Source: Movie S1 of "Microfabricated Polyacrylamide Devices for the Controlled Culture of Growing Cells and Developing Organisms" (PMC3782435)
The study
The authors make flat or micropatterned polyacrylamide gels, which are permeable to liquids, and clamp them against a glass coverslip. They test these devices with bacteria, fission yeast and nematode larvae, controlling the medium around them.

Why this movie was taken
It belongs to the bacterial tests using a simple flat gel. Escherichia coli (a derivative of strain MG1655) lies between the gel and the coverslip at 37 °C. According to the text, minimal medium with abundant lactose flows through a channel in a PDMS layer above the gel. The file's caption is empty, so the carbon source is taken from the text citing the movie. Single panel, phase contrast, 100X oil objective; cells appear dark on a grey background. There is no fluorescent marker in this view. The printed clock runs from 00:00:00 to 13:54:00 (read as h:min:s), which over 140 frames is about 6 min per frame. No scale bar is given.

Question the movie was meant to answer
What does a bacterium do over time in this device, and how are any cells arranged in the imaging plane?

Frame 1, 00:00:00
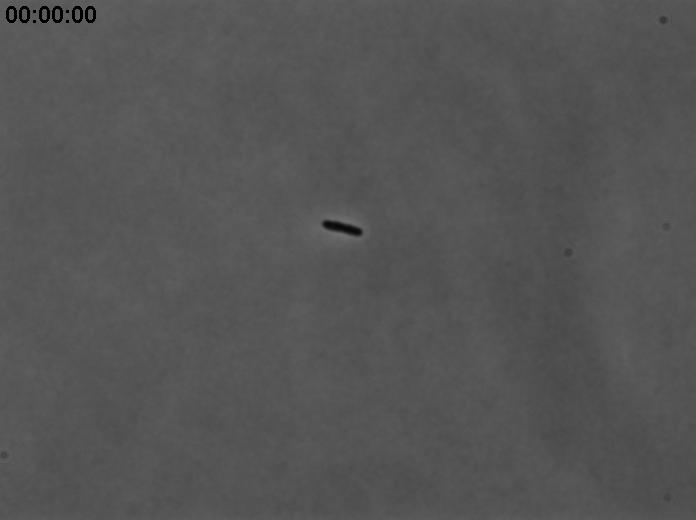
A single *E. coli* cell founds this system, held flat between the glass and a soft gel through which lactose medium should diffuse from the channel above. In well-studied *E. coli*, the permease LacY imports lactose and β-galactosidase (LacZ) splits it into glucose and galactose, which feed energy production and biosynthesis. LacZ also makes some allolactose, which releases the lac repressor and keeps both proteins expressed. The rod then lengthens by inserting new peptidoglycan along its side wall, guided by MreB, while the chromosome replicates and segregates. FtsZ assembles at midcell and directs the septum that splits the cell in two. The experiment asks whether the gel feeds the cell well enough to sustain this cycle for many hours, and whether it confines the descendants to one layer.

At time zero the founder is an isolated rod, roughly four to five times longer than wide, with no neighbours to compete with or push against. Its uniformly dark body suggests dense, intact cytoplasm, and its whole length is in focus, so it lies parallel to the glass. No clear midcell constriction shows, so it is probably before visible septation. One frame cannot reveal whether it is already growing or still adapting to lactose.

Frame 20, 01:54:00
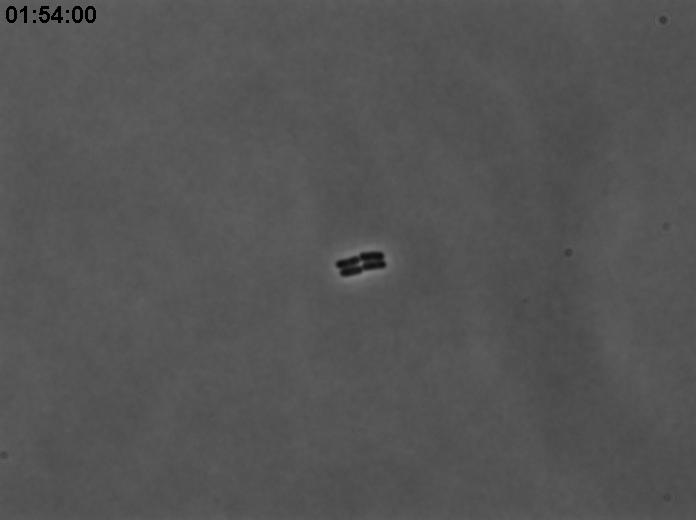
The founder was already growing, with no long adaptation lag to lactose. It lengthened by roughly a fifth in 18 minutes and showed a deep midcell constriction, where FtsZ-directed septal wall synthesis was presumably pinching the envelope inward. Within the next six minutes, by 00:24, it had become two daughters lying side by side. So fast a swing, against slow elongation, suggests stored compression released at separation. On agar, *E. coli* sisters slide side by side in over 90% of cases, but not in liquid (PMC2818839); between glass and agarose, daughters held at their old poles elongate toward each other and buckle (PMC5856753). Gel pressure or adhesion could act likewise here, but neither is tested.

Both daughters then lengthened steadily at nearly constant width, as expected from side-wall peptidoglycan insertion. Septa deepened from about 96 minutes and clear gaps stood in both by 108, giving four cells in a two-by-two block. The matched timing probably reflects their similar birth sizes and shared growth conditions. The cycle took about 85 minutes, so enough nutrients reach the cells to sustain growth. All four remain dark and in focus, consistent with a single layer so far.

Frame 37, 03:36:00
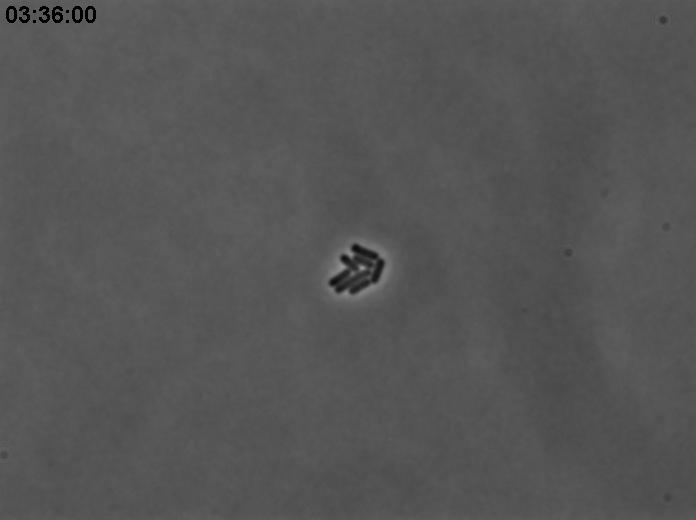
The four cells are near the end of another round of growth and division, with seven cells now present, and their growth reshaped the colony. By 02:00, one six-minute step after their birth, the end-to-end pairs pivoted at their junctions, turning the two-by-two block into a chevron and then an open triangle. Elongating rods probably pushed against one another, and small misalignments at the poles turned that push into rotation, so adhesion to the glass cannot be holding them rigidly.

One long cell became bent and, by 03:18, kinked near its middle. Compression by neighbours or hinging at a developing septum could both explain this. Another already showed a midcell gap at 03:18, and three of the four had divided by 03:30. Between 03:30 and 03:36, separated daughters swung and slid into a compact cluster, largely closing the triangle. Septation probably freed them to move, while gel pressure may have helped draw them together. The long rod on the triangle's open side is still whole.

For the three that divided, this cycle took roughly 95-110 minutes, with no clear sign of starvation. The cells still appear to lie in one plane; the paler inner ones probably reflect neighbouring phase halos.

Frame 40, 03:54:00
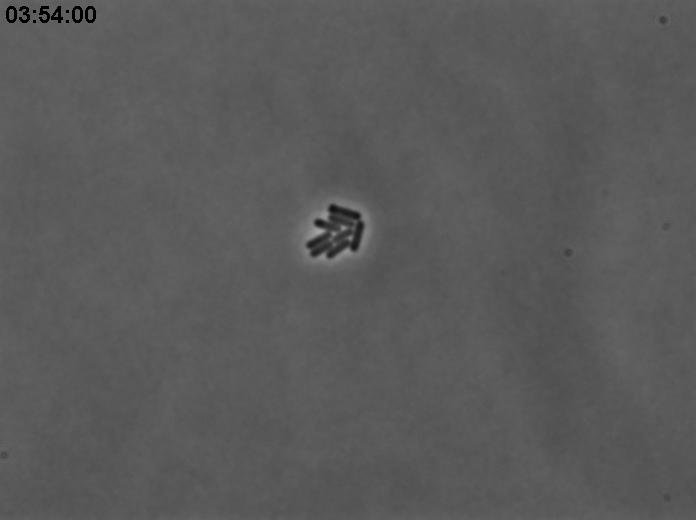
The colony has completed its third round of division, with eight cells, and most are elongating again at nearly constant width. The last undivided rod, within the lower arm, was continuous until 03:42 and shows a clear midcell gap from 03:48. It divided about half an hour after the first of its cousins, so the colony is already losing the near-perfect timing of its second division.

The two clearest outer rods, the topmost one and the one lying across the blunt end of the cluster, lengthened by about a fifth in 18 minutes. That is near the 15% expected for a 90-minute doubling, given the measurement error, so nutrients still seem to be arriving fast enough to sustain growth. Unlike the earlier swinging and folding, the neighbours keep almost the same fan-like order. Newborn cells have probably not yet lengthened enough to force another large rearrangement.

The whole cluster jumped within one six-minute step without changing its order. A stage shift is likelier than swimming or colony sliding, if the unmoved specks lie in the optics. All cells still appear to share one focal plane.

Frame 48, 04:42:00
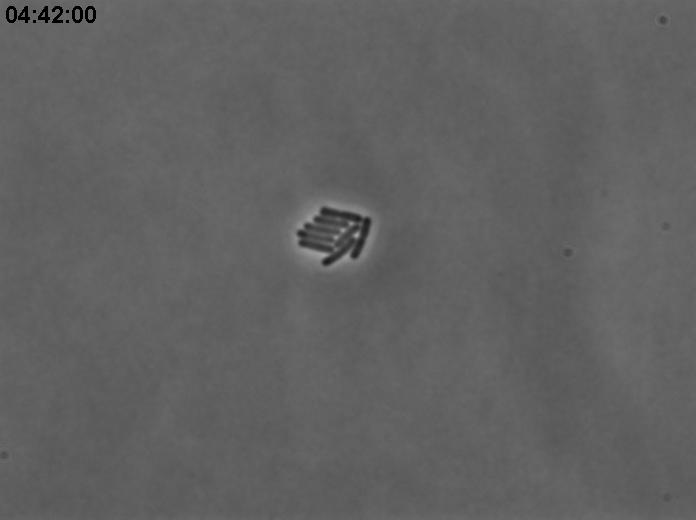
The eight cells keep elongating, and that growth has again ended in a sudden repacking. Until 04:18 they lengthened in nearly the same fan; then, within one six-minute step, the two outer rods of the lower arm swung together by roughly 30-40° and lay beside the upper arm. The fan's open wedge closed, leaving about five nearly parallel rods, with two oblique cells and the rod across the blunt end behind them.

Slow lengthening followed by a fast swing suggests that growth built up compression until contact or adhesion gave way, probably at the pair's inner poles, where they met the oblique cells. Gel pressure and side-to-side adhesion could favour the parallel packing, but the frames cannot separate them.

The topmost and blunt-end rods lengthened by about 25-40% over 48 minutes, so growth continues, perhaps slightly below a 90-minute doubling. No division is certain, which fits births between 03:18 and 03:48. All remain in one focal plane.

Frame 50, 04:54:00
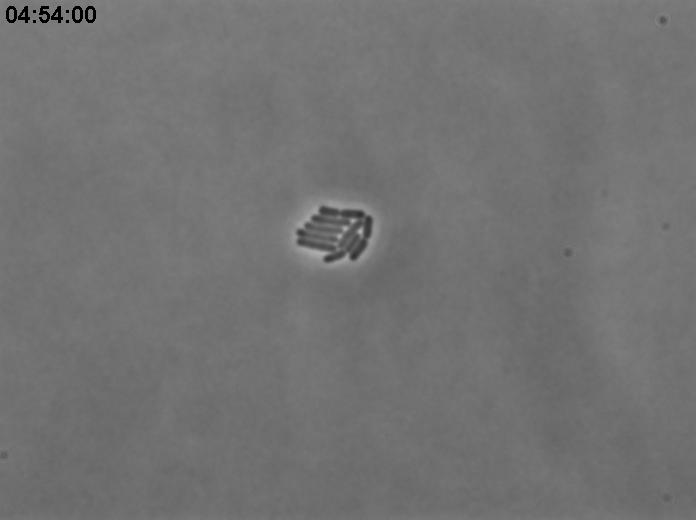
About three of the eight cells have now divided, opening the fourth round of division and bringing the count to roughly eleven. At 04:48 the topmost rod showed a midcell gap and the blunt-end rod a notch, both consistent with late septation. By 04:54 each had become two short rods, and the outer oblique cell had also split. Gaps appearing near midcell fit FtsZ-directed septation, which in *E. coli* the Min system and nucleoid occlusion keep away from the poles and unsegregated DNA.

The topmost daughters stay nearly in line, but those at the blunt end hinge at their new poles and the oblique pair also bends apart. Septation probably turned stiff rods into joints where stored compression could relax. This time the parallel rods kept their order.

These cells took roughly 75-95 minutes since their last division, so growth has not clearly slowed. The four inner parallel rods appear undivided, either from ordinary cycle variation or because neighbouring phase halos hide early septa. All cells remain in one layer.

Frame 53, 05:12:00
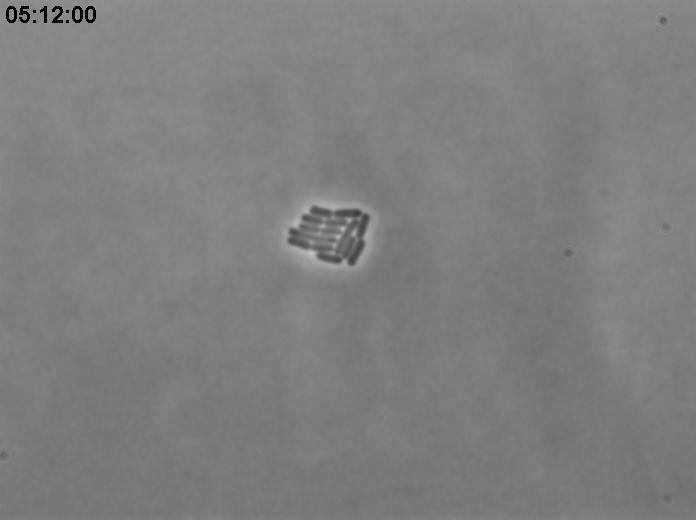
The colony has nearly finished its fourth round of division. The four inner parallel rods, still apparently whole at 04:54, show midcell gaps by 05:06 that persist at 05:12, so each has probably become two cells. That gives 15; the long inner oblique rod, one of the last pair born in the previous round, shows no clear gap. Most cells therefore divided within roughly 18-24 minutes of one another, about 75-100 minutes after their last division. Such residual synchrony is expected this few generations after a single founder. It also suggests that inner cells are not yet starved relative to edge cells.

The freed outer daughter of the oblique cell swung by about 30-35°, mostly by 05:00, and now lies alongside the lowest parallel row. The blunt-end pair also partly straightened. Neighbour pushing, side adhesion or gel pressure could each drive this alignment. The inner sisters, with neighbours on both sides, have so far stayed end to end. Everything remains in one focal plane, consistent with a single layer.

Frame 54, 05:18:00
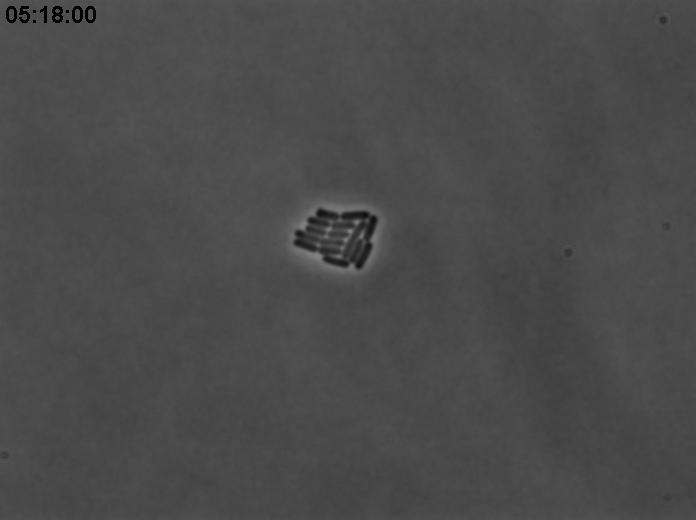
The colony has paused only in appearance: its roughly 15 cells are probably in early elongation after the fourth round of division, and six minutes is too short to show much. A 90-minute doubling predicts only about 5% more length, a fraction of a cell width per rod. The cluster's outline is perhaps 2-3% longer and wider, which fits continued growth but lies near the measurement error.

The cells keep the same neighbours and angles, and the inner sisters remain end to end. The burst of hinging that followed septation has therefore settled, and new growth has not yet visibly forced another rearrangement. The long inner oblique rod still shows no clear midcell gap, so it is probably the last to divide.

The cells look darker because the whole field dimmed, so this does not indicate denser cytoplasm. The colony also shifted intact while the specks stayed put, again suggesting stage movement rather than motility.

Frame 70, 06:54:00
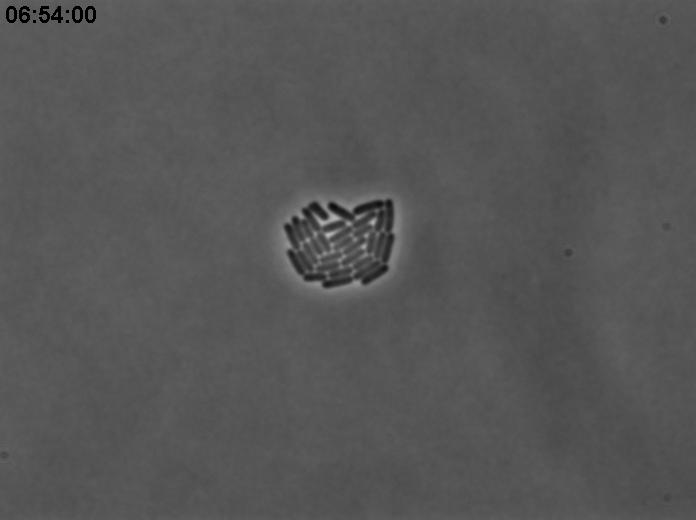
The colony has completed its fifth round of division, roughly doubling its area and reaching 32 cells, as five doublings predict. The inner oblique rod, the last of the fourth round, divided by 05:24, about 95 minutes after its own late birth. The paired rows then folded as a block. The outer sisters turned together by about 20° by 05:36 and 40° by 06:06, leaving a chevron against their inner sisters. End-to-end growth against the blunt-end cells probably buckled the rows at their weakest points, the new poles.

Divisions began at the blunt-end edge by about 06:00, reached the top edge by 06:12, and then appeared along the lower edge and inside until about 06:48. This spread of some 50 minutes, against about 30-35 last round, shows synchrony fading, as expected when small differences in birth size and growth accumulate. The earliest cycle took about 65-70 minutes, so starvation is not evident.

Between 06:42 and 06:48 the daughters at the lower edge swung inward, closing the gap there and rounding the cluster. Everything stays in focus, consistent with one layer.

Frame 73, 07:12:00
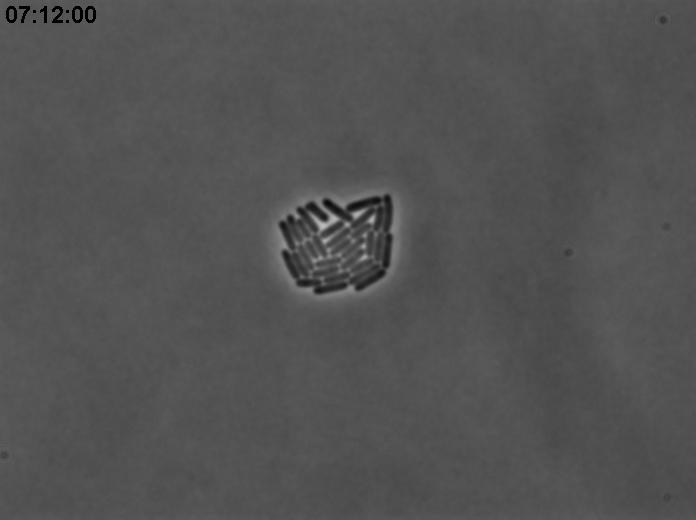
The colony is mainly in the elongation phase between its fifth and sixth divisions, with no new division that I can confirm. Clear edge rods, including the lowest one and the long one beside the notch, lengthened by roughly 15-20% in 18 minutes at nearly constant width. The colony's outline enlarged by a similar amount. Both fit the 15% expected for a 90-minute doubling, so 32 cells still show no sign of outgrowing the nutrient supply through the gel.

Expansion was uneven: the colony extended by about 10-13% along its steep flanking rows but only a few percent across them. Rods add length rather than width, so those end-to-end rows probably drove their flanks apart lengthwise. Most neighbours kept their order, but an inner rod beneath the notch gradually tilted by about 15°. It borders a small cell-free pocket, which probably lets it turn as neighbours push. That pocket persists, so gel pressure and adhesion have not closed every gap, and all cells remain in one focal plane.

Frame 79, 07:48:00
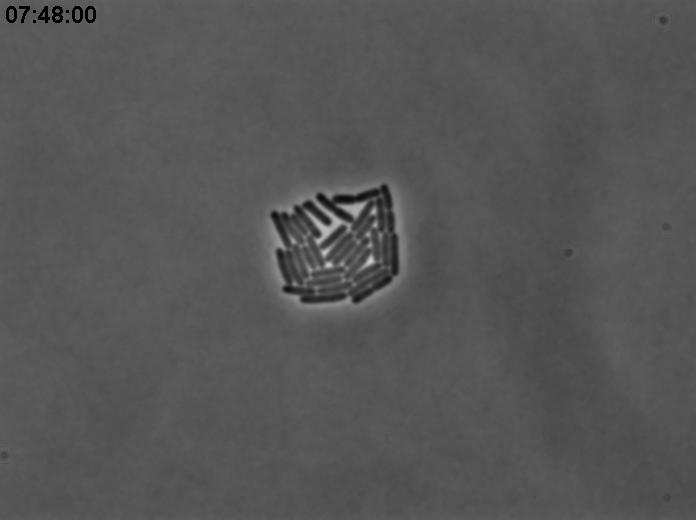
The colony is finishing its fifth round of elongation, and the first cells of the sixth round are dividing. The clear lower-edge rods lengthened by roughly 30-40% in 36 minutes, and the outline's area grew by about a third. Both fit a doubling time near 90 minutes, so nutrient supply still appears adequate.

The long rod beside the notch developed a midcell constriction by 07:42. By 07:48 it had bent there by about 20-30°, and the adjoining corner rod also showed a midcell gap. Both are probably in late septation or just divided. The bend suggests that the weakened septum yields as neighbours push, as in earlier rounds.

Inner oblique rods tilted gradually by about 10-15° toward the steep flanking rows, probably because lengthening flanks sheared the interior. The pocket beneath the notch persists, and small gaps between differently oriented groups widened. Stiff rods thus transmit growth forces without filling every space, while all remain in one focal plane.

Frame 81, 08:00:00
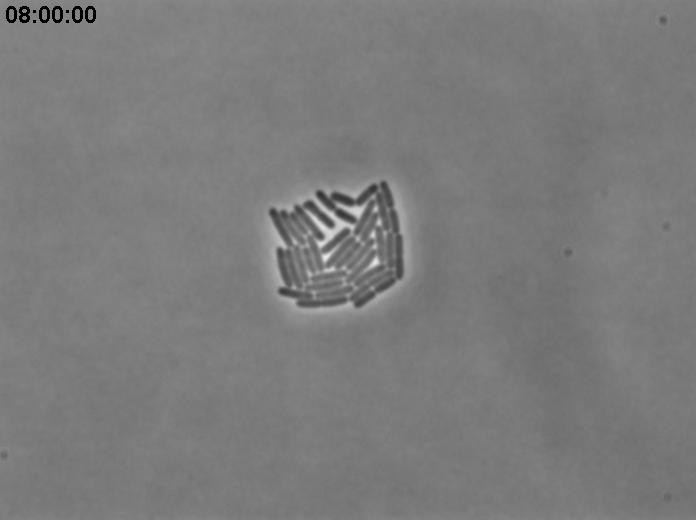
The sixth round of division is spreading along the colony edge, and a separating pair has folded inward. The bent rod beside the notch is now clearly two cells: between 07:48 and 08:00 their angle sharpened from about 20-30° to 60-70°, with the new poles dipping into the adjoining pocket. The pair's outer ends stayed about as far apart or slightly closer while the cells lengthened. This suggests lengthwise compression buckled the chain at its septum, probably toward the open pocket because resistance was lowest there.

The neighbouring rod bordering that pocket and a lower-edge rod also show clear midcell gaps by 07:54. By 08:00 another lower-edge rod and one on the steep flank appear constricted. Interior septa remain unclear, so this need not mean that edge cells divide earlier.

The outline's area grew by roughly 10%, matching a 90-minute doubling, so nutrient supply still appears adequate. The cells remain in one focal plane; their paler look follows a brighter field.

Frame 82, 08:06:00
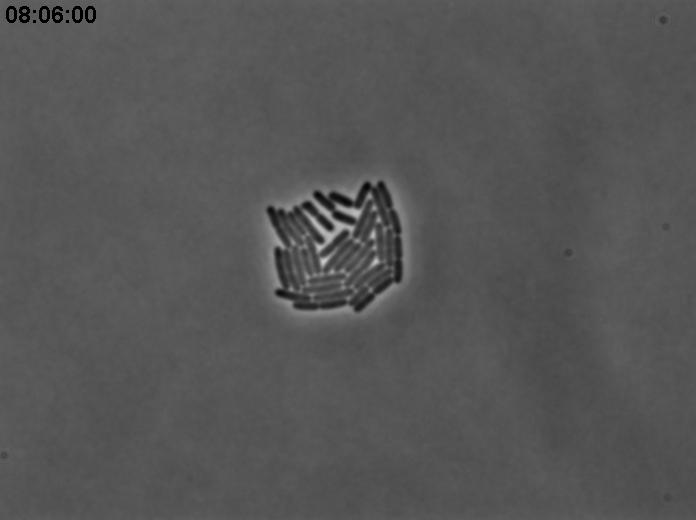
The folded pair keeps buckling as the sixth round of division spreads. Its flank-side daughter swung about 20° in six minutes, so the fold sharpened from roughly 60-70° to about 90°. That daughter now lies nearly parallel to the inner rods below it. Its outer pole drew nearer its sister's and away from the outer flank rod, while the inner flank rod's end advanced into that space. Growth of the flank row probably pushed the daughter over; gel pressure or side adhesion could also favour its new alignment.

Septation advanced elsewhere: the lower-edge rod and the lowest flank rod, apparently constricted before, now show clear gaps, and a rod on the notched edge has a new midcell constriction. Each is probably in late septation or just divided.

Both colony dimensions grew by about 1-3%, compatible with the roughly 5% area gain expected for a 90-minute doubling but near measurement error. The cells' darker look follows field dimming. All stay in one focal plane.

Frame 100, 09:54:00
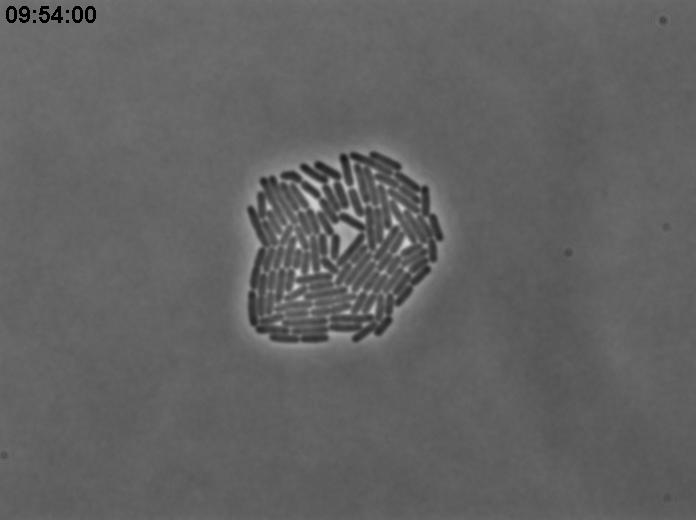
The colony has finished its sixth round of division and is well into its seventh, growing from roughly 40 cells to about 100. Its length and width each rose by about 45%, so its area slightly more than doubled in 108 minutes. That implies a doubling time near 95-100 minutes, so nutrients still seem to reach the interior. Many cells split by about 08:42 and rods then lengthened visibly until about 09:18; new gaps followed, including in the long lower-edge rod by 09:30.

The folded daughter had become upright by 08:18, and neighbours gradually filled much of the notch. The flank beside it bowed outward, and its outer rods increasingly lie along the colony edge, probably turned by push from within. On the opposite flank, an edge rod divided by 08:12, and within six minutes its inner daughter swung almost crosswise and jutted from the rim: a fresh septum again acted as the hinge. As neighbours grew, this rod folded back against the edge between 09:18 and 09:30; by 09:54 that edge had kinked inward, as expected if growth buckled the chain.

A triangular pocket remains inside, probably bridged by stiff surrounding rods. All cells stay in focus, consistent with one layer.

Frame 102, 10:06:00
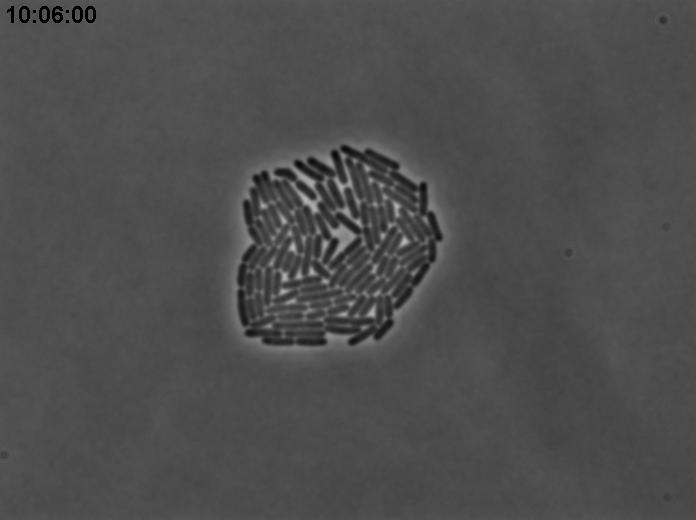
The colony continues its seventh round of division, and newly separated rods are refolding one flank while the internal pocket shrinks. The outline grew by about 5% in length and width, or 10% in area over 12 minutes. That fits a doubling time near 90 minutes, so nutrient supply still appears adequate.

Just below the kinked edge, a rod showed a midcell gap by 10:00, and its daughters had bent apart by roughly 40° by 10:06. The edge rod above the kink also became two angled pieces. The kink sharpened, probably because compression along the edge folded these chains at their new septa.

Inside, the upright rod beside the pocket tilted by about 25-30°, starting by 10:00, and leaned into the open space as the pocket narrowed. Surrounding rods can therefore bridge a gap only temporarily: growth pressure probably turns loosely supported cells into it. More gaps divide the interior rows, so septation is not confined to the edge. All cells remain in one focal plane.

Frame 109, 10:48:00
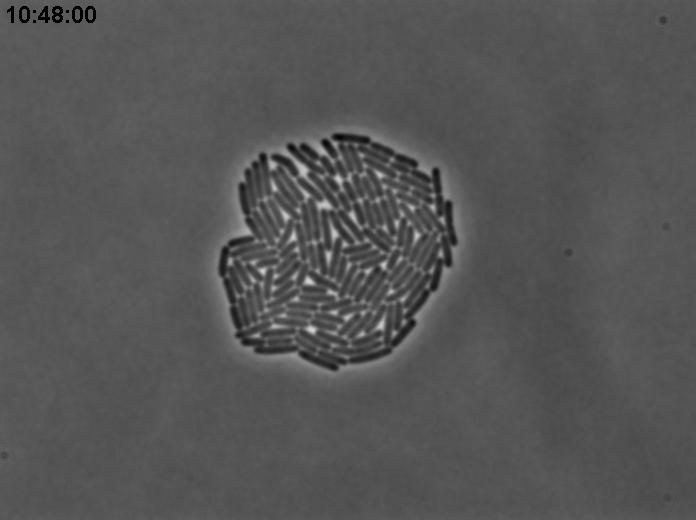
The colony is completing much of its seventh round of division while continued elongation closes the old pocket and rounds the outline. Length and width rose by about 16-18%, or roughly 36% in area over 42 minutes. This matches the 38% expected for a 90-minute doubling, so over a hundred cells still show no clear nutrient limitation.

The pocket narrowed until 10:18, then filled largely by 10:24 as bordering rods slid and turned into it, some lying almost crosswise to their former neighbours. Smaller triangular gaps opened elsewhere and persisted, probably because stiff rods meeting at mismatched angles cannot tile the plane. Growth thus redistributes voids rather than abolishing them.

On the kinked flank, the rod beneath the kink swung by about 40°, deepening the cleft; continued compression probably drives this fold. At the upper edge, a long rod became two by 10:36 and the adjoining protruding rod turned along the rim. Lower-edge rods also realigned as that side bulged, consistent with outward push. All cells stay in focus, consistent with one layer.

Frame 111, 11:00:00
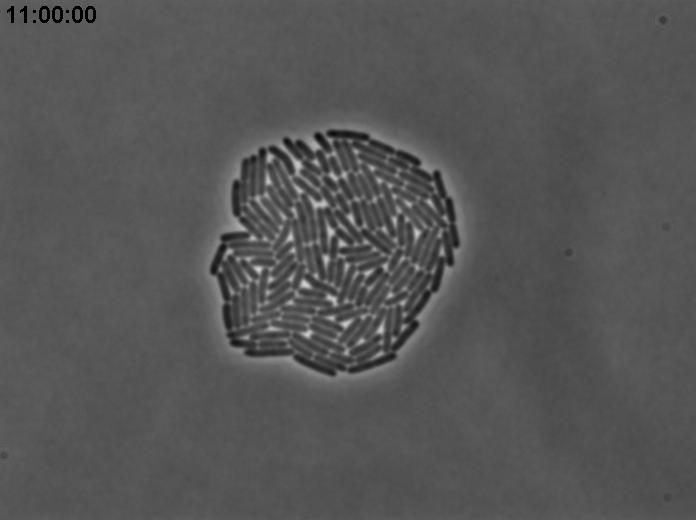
The colony keeps growing exponentially while some cells finish division and the rim adjusts to the outward push. Length and width rose by about 4-5%, or roughly 9% in area over 12 minutes, as the colony reached about 150 cells. That fits a doubling time near 90-95 minutes, so nutrient supply still appears adequate.

On the rounded flank opposite the cleft, a long, slightly bent edge rod was still whole at 10:54 but by 11:00 showed a clear midcell gap. Just above it, an upright rod, already pinched at 10:48, had separated by 10:54; its upper daughter then tilted about 10-15° to follow the rim while the lower one turned inward beneath it. Interior growth probably pushed both, and the new gap let them turn independently. Several oblique rods in the upper interior also now look like shorter pairs, suggesting that septation continues there.

Beside the cleft, the outer edge rod swung roughly 20°, mostly by 10:54, its lower pole moving outward; lengthening rows behind it probably levered it out. A bright gap near the lower edge shrank while central ones persist, so packing is still being redistributed. All cells remain in focus, consistent with one layer.

